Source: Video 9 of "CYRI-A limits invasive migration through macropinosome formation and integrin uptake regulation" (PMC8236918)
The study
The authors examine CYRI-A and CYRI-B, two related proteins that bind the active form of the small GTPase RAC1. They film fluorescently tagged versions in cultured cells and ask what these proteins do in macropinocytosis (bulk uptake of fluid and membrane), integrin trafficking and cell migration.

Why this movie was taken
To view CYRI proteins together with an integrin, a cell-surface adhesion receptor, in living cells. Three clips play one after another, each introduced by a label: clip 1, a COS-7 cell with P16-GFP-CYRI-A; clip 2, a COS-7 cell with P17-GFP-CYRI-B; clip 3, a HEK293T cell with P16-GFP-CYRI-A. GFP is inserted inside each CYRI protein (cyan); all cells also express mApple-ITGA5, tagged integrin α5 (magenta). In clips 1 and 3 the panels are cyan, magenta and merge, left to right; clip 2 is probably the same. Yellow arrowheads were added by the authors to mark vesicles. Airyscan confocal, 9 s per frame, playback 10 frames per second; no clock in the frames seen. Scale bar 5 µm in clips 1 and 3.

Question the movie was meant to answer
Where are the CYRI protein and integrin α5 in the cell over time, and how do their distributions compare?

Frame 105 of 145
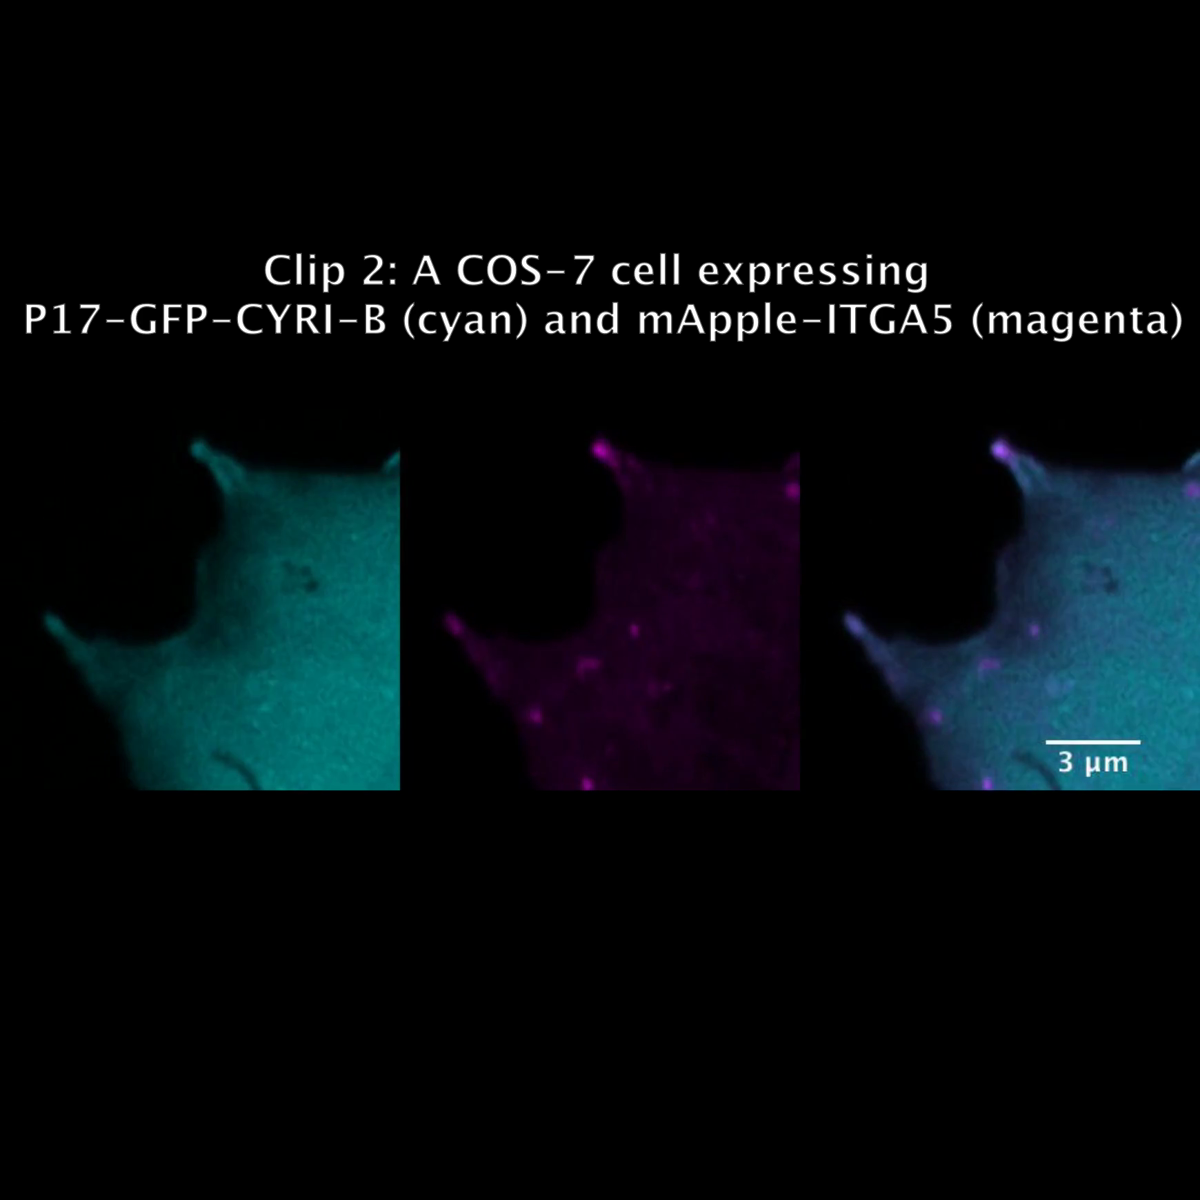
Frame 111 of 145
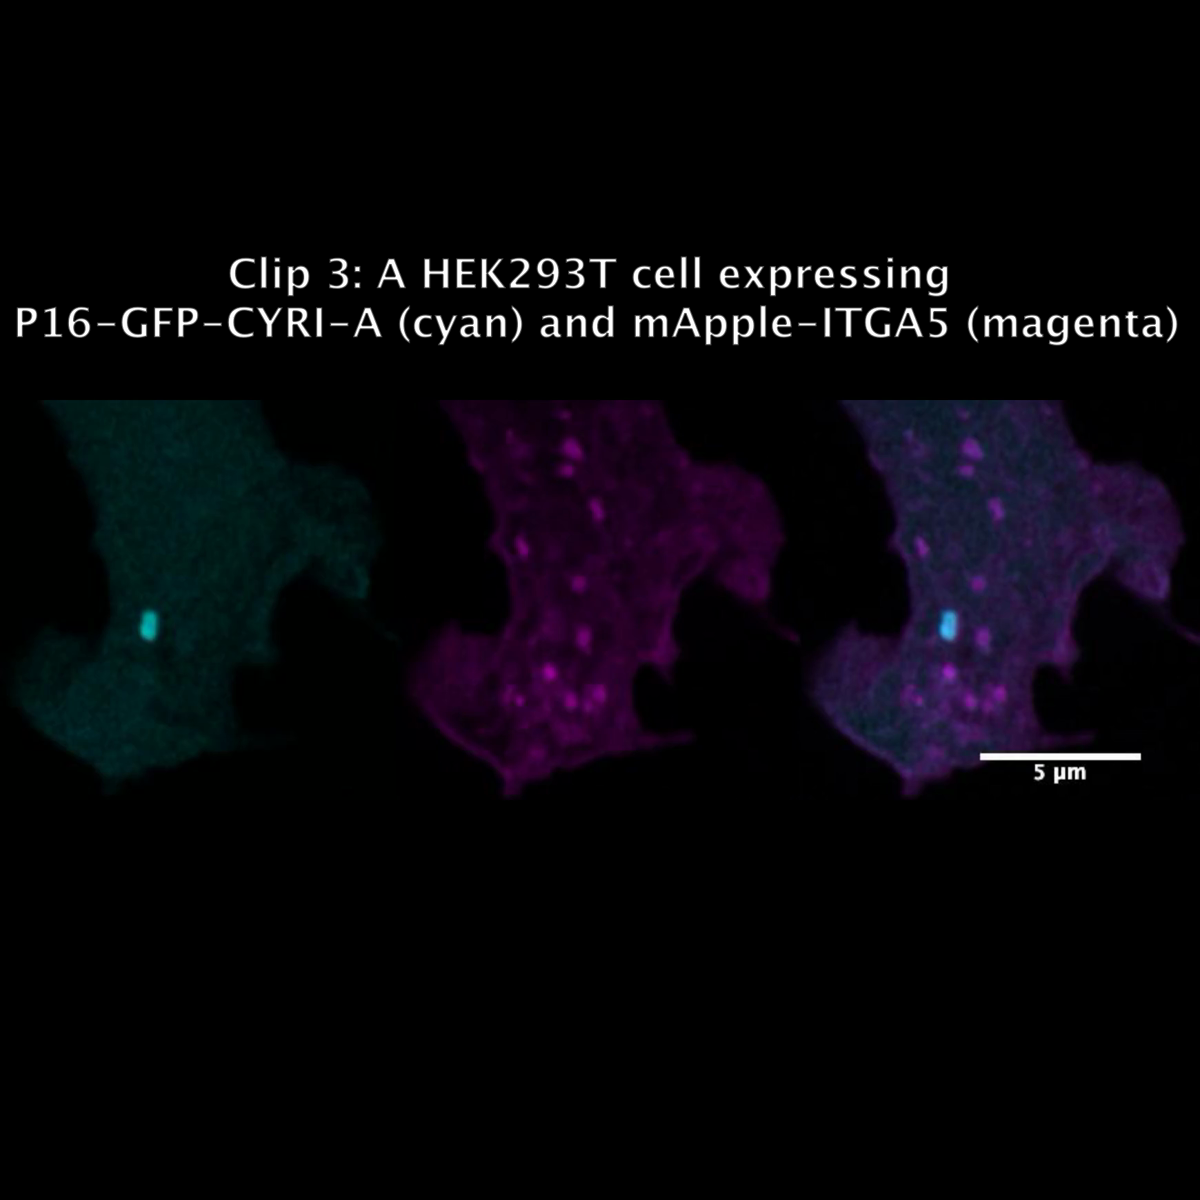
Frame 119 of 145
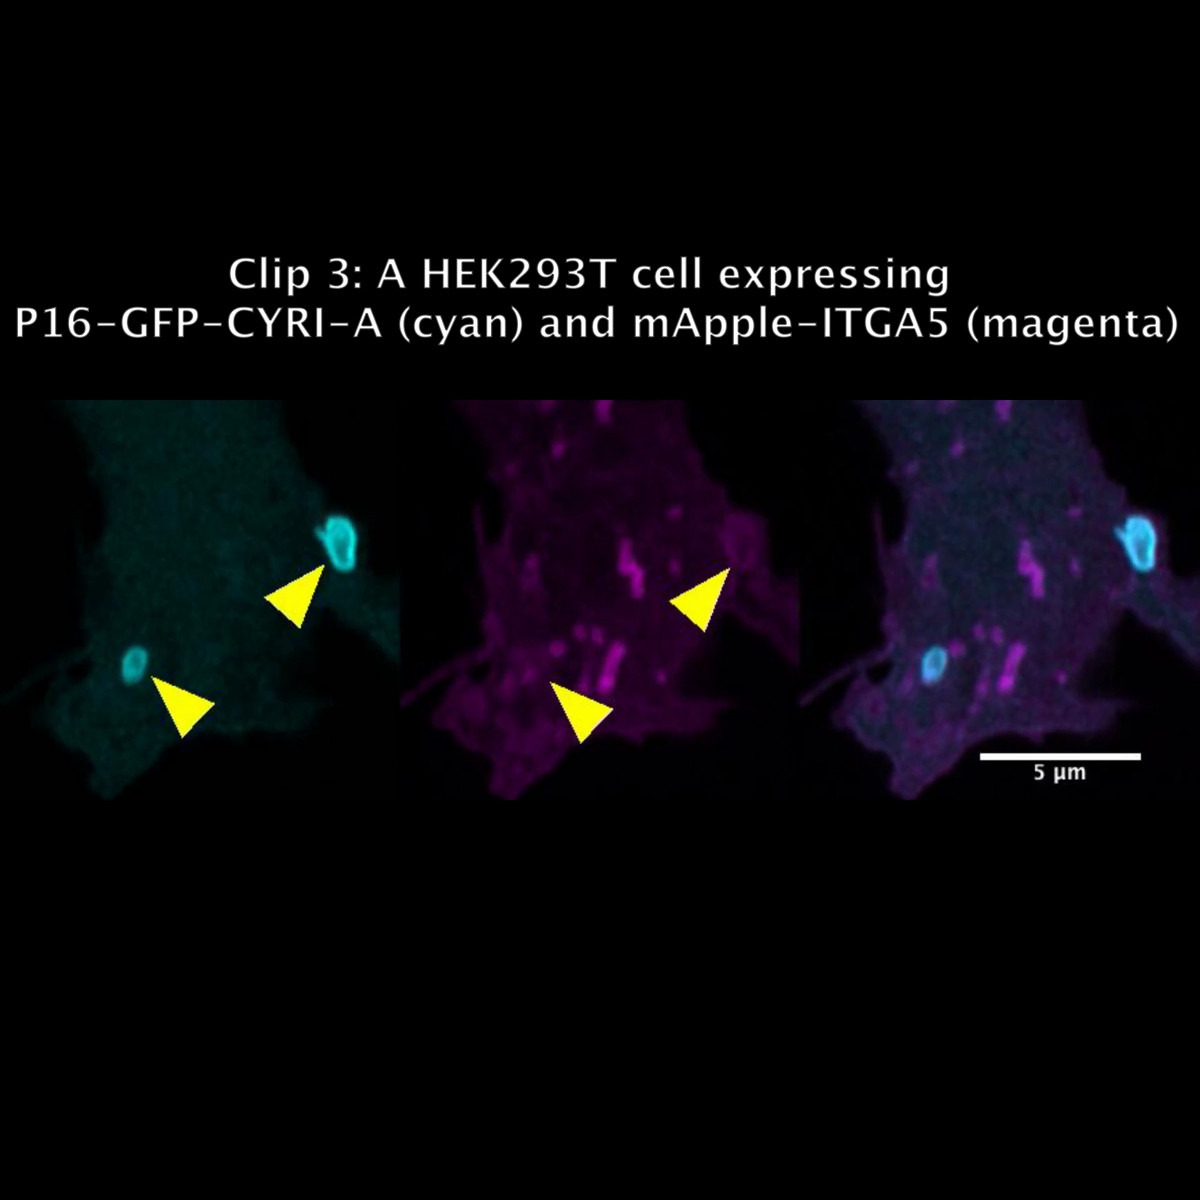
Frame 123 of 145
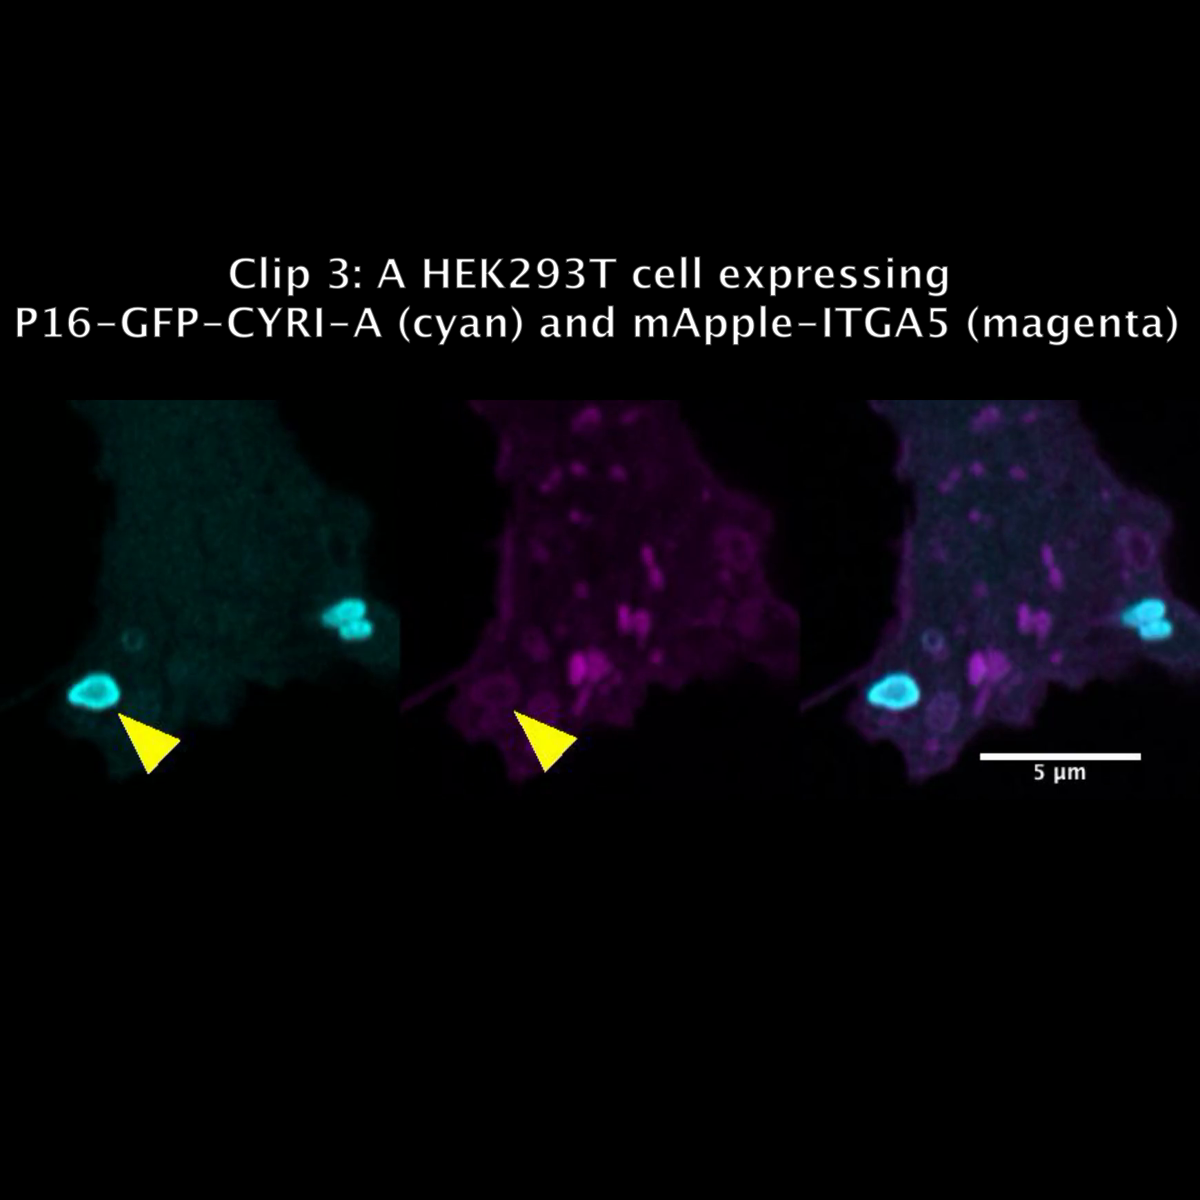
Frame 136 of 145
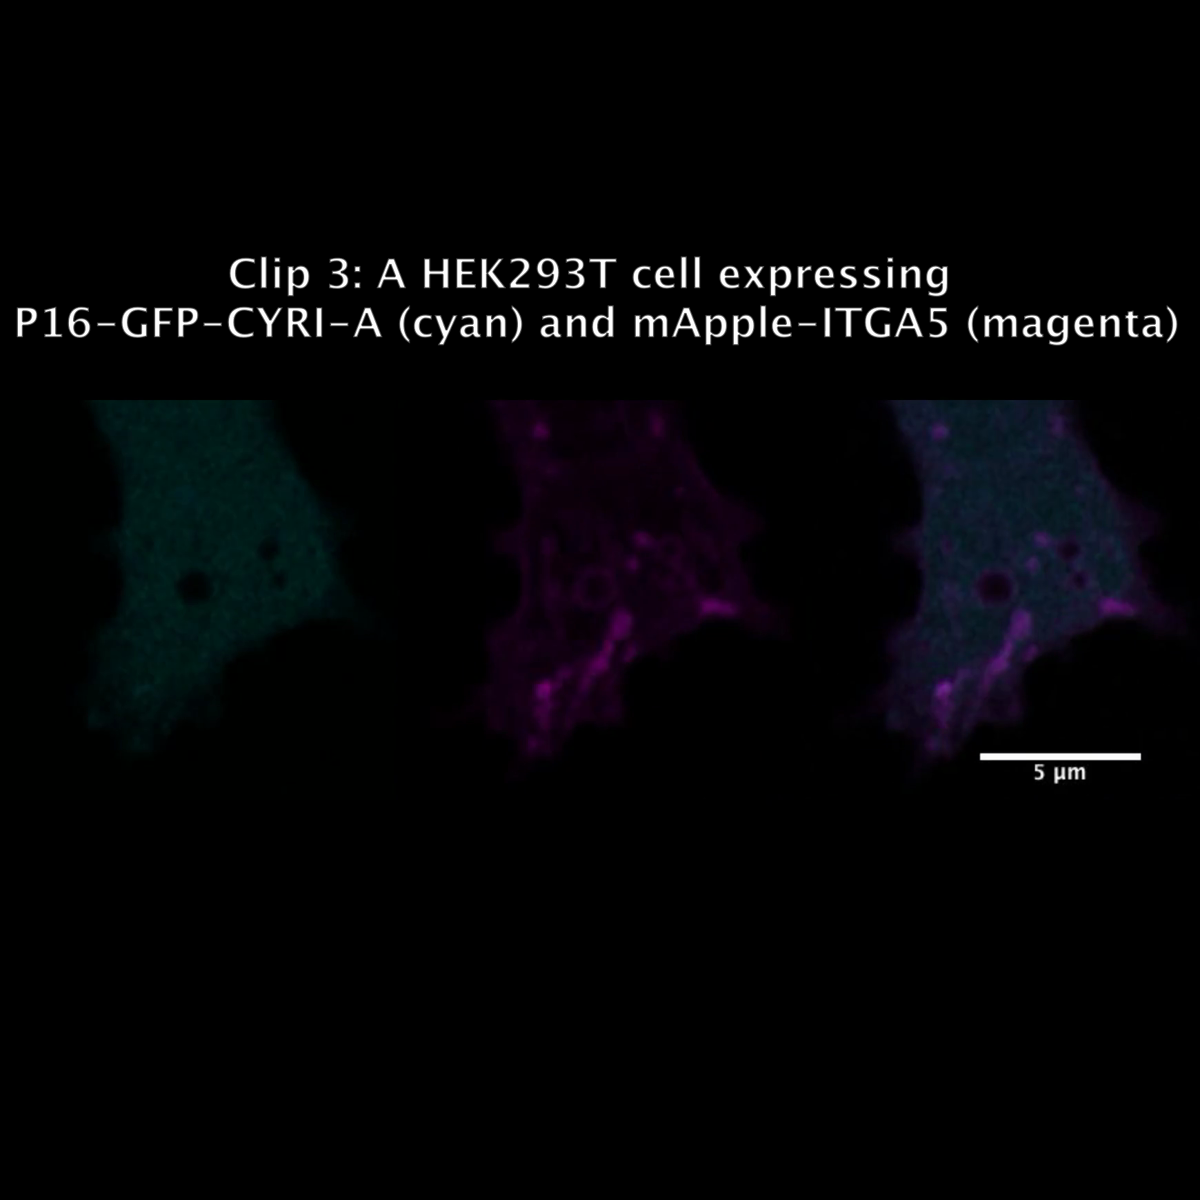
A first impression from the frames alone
Neighbouring uptake compartments load and lose CYRI-A independently, even when nearly touching. Frames: around frames 120-123 the side-lobe ring drops from bright to uncoated while a faint lower-lobe ring becomes intensely CYRI-A-coated. At frame 128 an uncoated, integrin-rimmed vesicle lies directly against a CYRI-A-coated ring. Knowledge: CYRI proteins bind active RAC1 reversibly. Inference: the coat is set by the state of each membrane (RAC1-GTP, lipids, or connection to the surface), not by a cell-wide pulse or by position in the cell. Because a ring is visible before its strong coat, recruitment may read a late step such as closure. A further possibility is that compartments compete for a limited CYRI-A pool, so that release from one feeds the next. One cell, one plane and 9 s sampling limit this.

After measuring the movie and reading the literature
Neighbouring drinking vesicles gain and lose CYRI-A separately
In one filmed cell, five fluid-uptake vesicles, some about a micrometre apart, gained and lost the protein CYRI-A at different times; why they differ was not tested, and whether they compete for the protein could not be settled.

The cause cannot be tested in this clip: it has no reporter of active RAC1, lipids or sealing, and only one plane of one cell. What is seen is timing. In clip 3, 5 of 5 tracked CYRI-A compartments brighten or fade at different times. The side-lobe ring falls from 195 to 45 between frames 120 and 121 while lower ring B rises from 38 to 142. B peaks at 237 and is bare at 127, beside coated ring C. C is bare at 129, beside coated compartment D. Thus 2 of 2 adjacent pairs, 0.7-1.1 µm apart, hold opposite states.

Three of the five keep a dark lumen and integrin rim after losing CYRI-A, so those losses are not defocus. For A and D this control fails or is unclear.

Other movies give limited support. In Video 7 clip 1, one ring goes 40 to 132 to 50 while its neighbour stays at 62-77 despite a RAC1 rim. In Video 8 clip 2, by eye, one CYRI-A ring lies beside a PIP3-reporter ring with little CYRI-A. Video 1 is mixed: foci flare both apart and together. Video 2 was not tested.

The likeliest explanation (about 80%) is that each cup runs its own RAC1 and PI3K sequence and CYRI-A marks a stage of it; the mechanism is inferred from the paper's other experiments. Independence is not complete, however. Frame-to-frame coat changes in the two lobes are uncorrelated (0.04), yet their levels correlate at 0.46 and 0.51 in two of three windows, and coats vanish after frame 131. A shared control over when cups start is not excluded.

Competition is unsettled and unproven. Cytosol falls about 5-6% as coats build, and raw correlations with total coat are negative (-0.36 to -0.70). After detrending they are -0.16 to -0.36, mostly matched by shifted controls, and magenta is negative too. The lobes do not trade signal.

The reading that recruitment reports closure belongs to the authors, who could not resolve before from after closure. The 'ring before coat' is not clearly resolved here: for B, integrin ring and faint CYRI-A become measurable in the same frame.

Fig. S4I and Fig. 9A show this experiment, for integrin colocalisation only. Figs 4A and 6A already show structures lighting in turn, and the reported 50-100 s residence overlaps the 27-72 s here. The source is the nearest paper opened; what remains beyond it is an explicit neighbour comparison in one cell that follows from its account. Low interest.

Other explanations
1. Focus or z-drift: about 5% as main cause. Against: 3 of 5 compartments keep lumen and integrin rim; adjacent vesicles change oppositely. For: not excluded for A and D.
2. Shared cell-wide control: under 5% as sole cause, since adjacent pairs are out of phase; perhaps 30% as a control on when cups start. For: positive level correlations 0.46 and 0.51, joint low at f127-128, none after f131, joint flare in V1 at about f27-30. Against: 0.09 in f118-131; changes r=0.04, 0.07, -0.08. A correlation of 0.74 between foci in two different V1 cells shows such values also arise by chance.
3. Competition or hand-off: about 10% as a meaningful driver. For: the side ring falls as B rises at f120-121; cytosol falls about 5-6% from f118 to f124 and rises 3-4% from f130 to f131; cytosol vs total coat r=-0.68 (f111-131), -0.70 and -0.36 raw, and -0.40, -0.29 and -0.54 for changes. Against: detrended r is -0.16 (f111-138), -0.35 and -0.36, with circular-shift fractions 0.59, 0.05 and 0.20; magenta in the same region is also negative (-0.38, -0.18, -0.21); cytosol was highest-but-one at f119 although coat was 312; little recovery at f127-128 when coat fell to about 160. No lobe anticorrelation beyond -0.34 (lag -3, n=17). Depletion and competition are different: even real depletion would not show hand-off.
4. Bleaching: unlikely; later coats are nearly as bright (D 212 vs B 237).
5. Position fixes the coat: not supported; the same lobe holds both states at once.
6. CYRI-A reads closure: proposed by the authors; not testable here, and the supposed pre-coat ring is not clearly resolved.

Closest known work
Nearest paper opened: PMC8236918 (the source). Same: transient CYRI-A on each cup, same order of events, closure proposal, similar duration. Left over: only the explicit neighbour-to-neighbour comparison and the inconclusive competition test, which follow from its account.
PMC11219039 (opened by keyword): CYRI-B vesicles last about 40 s and are recruited cup by cup before RAB5; no neighbour comparison in the passages read.
Not opened, abstracts only: PMC4179697 (localised lipids and GTPases in cups), PMC5813501 (Ras/PIP3 self-amplification within cups), PMC8203412 (RAC1 deactivation needed for completion). Searches for neighbour asynchrony or competition found nothing closer.

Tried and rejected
Hand-off by lobe correlation, levels and changes, lags -3 to +3: no clear anticorrelation. Cytosolic depletion with magenta control: negative but not robust. Cell-wide pulse: rejected as sole cause by adjacent opposite states, not rejected as a control on initiation. Integrin ring before coat: not resolved. V1 foci: level correlations -0.27 to 0.74; 0.36 between two foci of the same cell and 0.74 between different cells, so not usable as support. Saturation, bleaching, arrowheads checked. Cannot be run here: RAC1-GTP state, sealing, volume focus control, expression-level dependence.

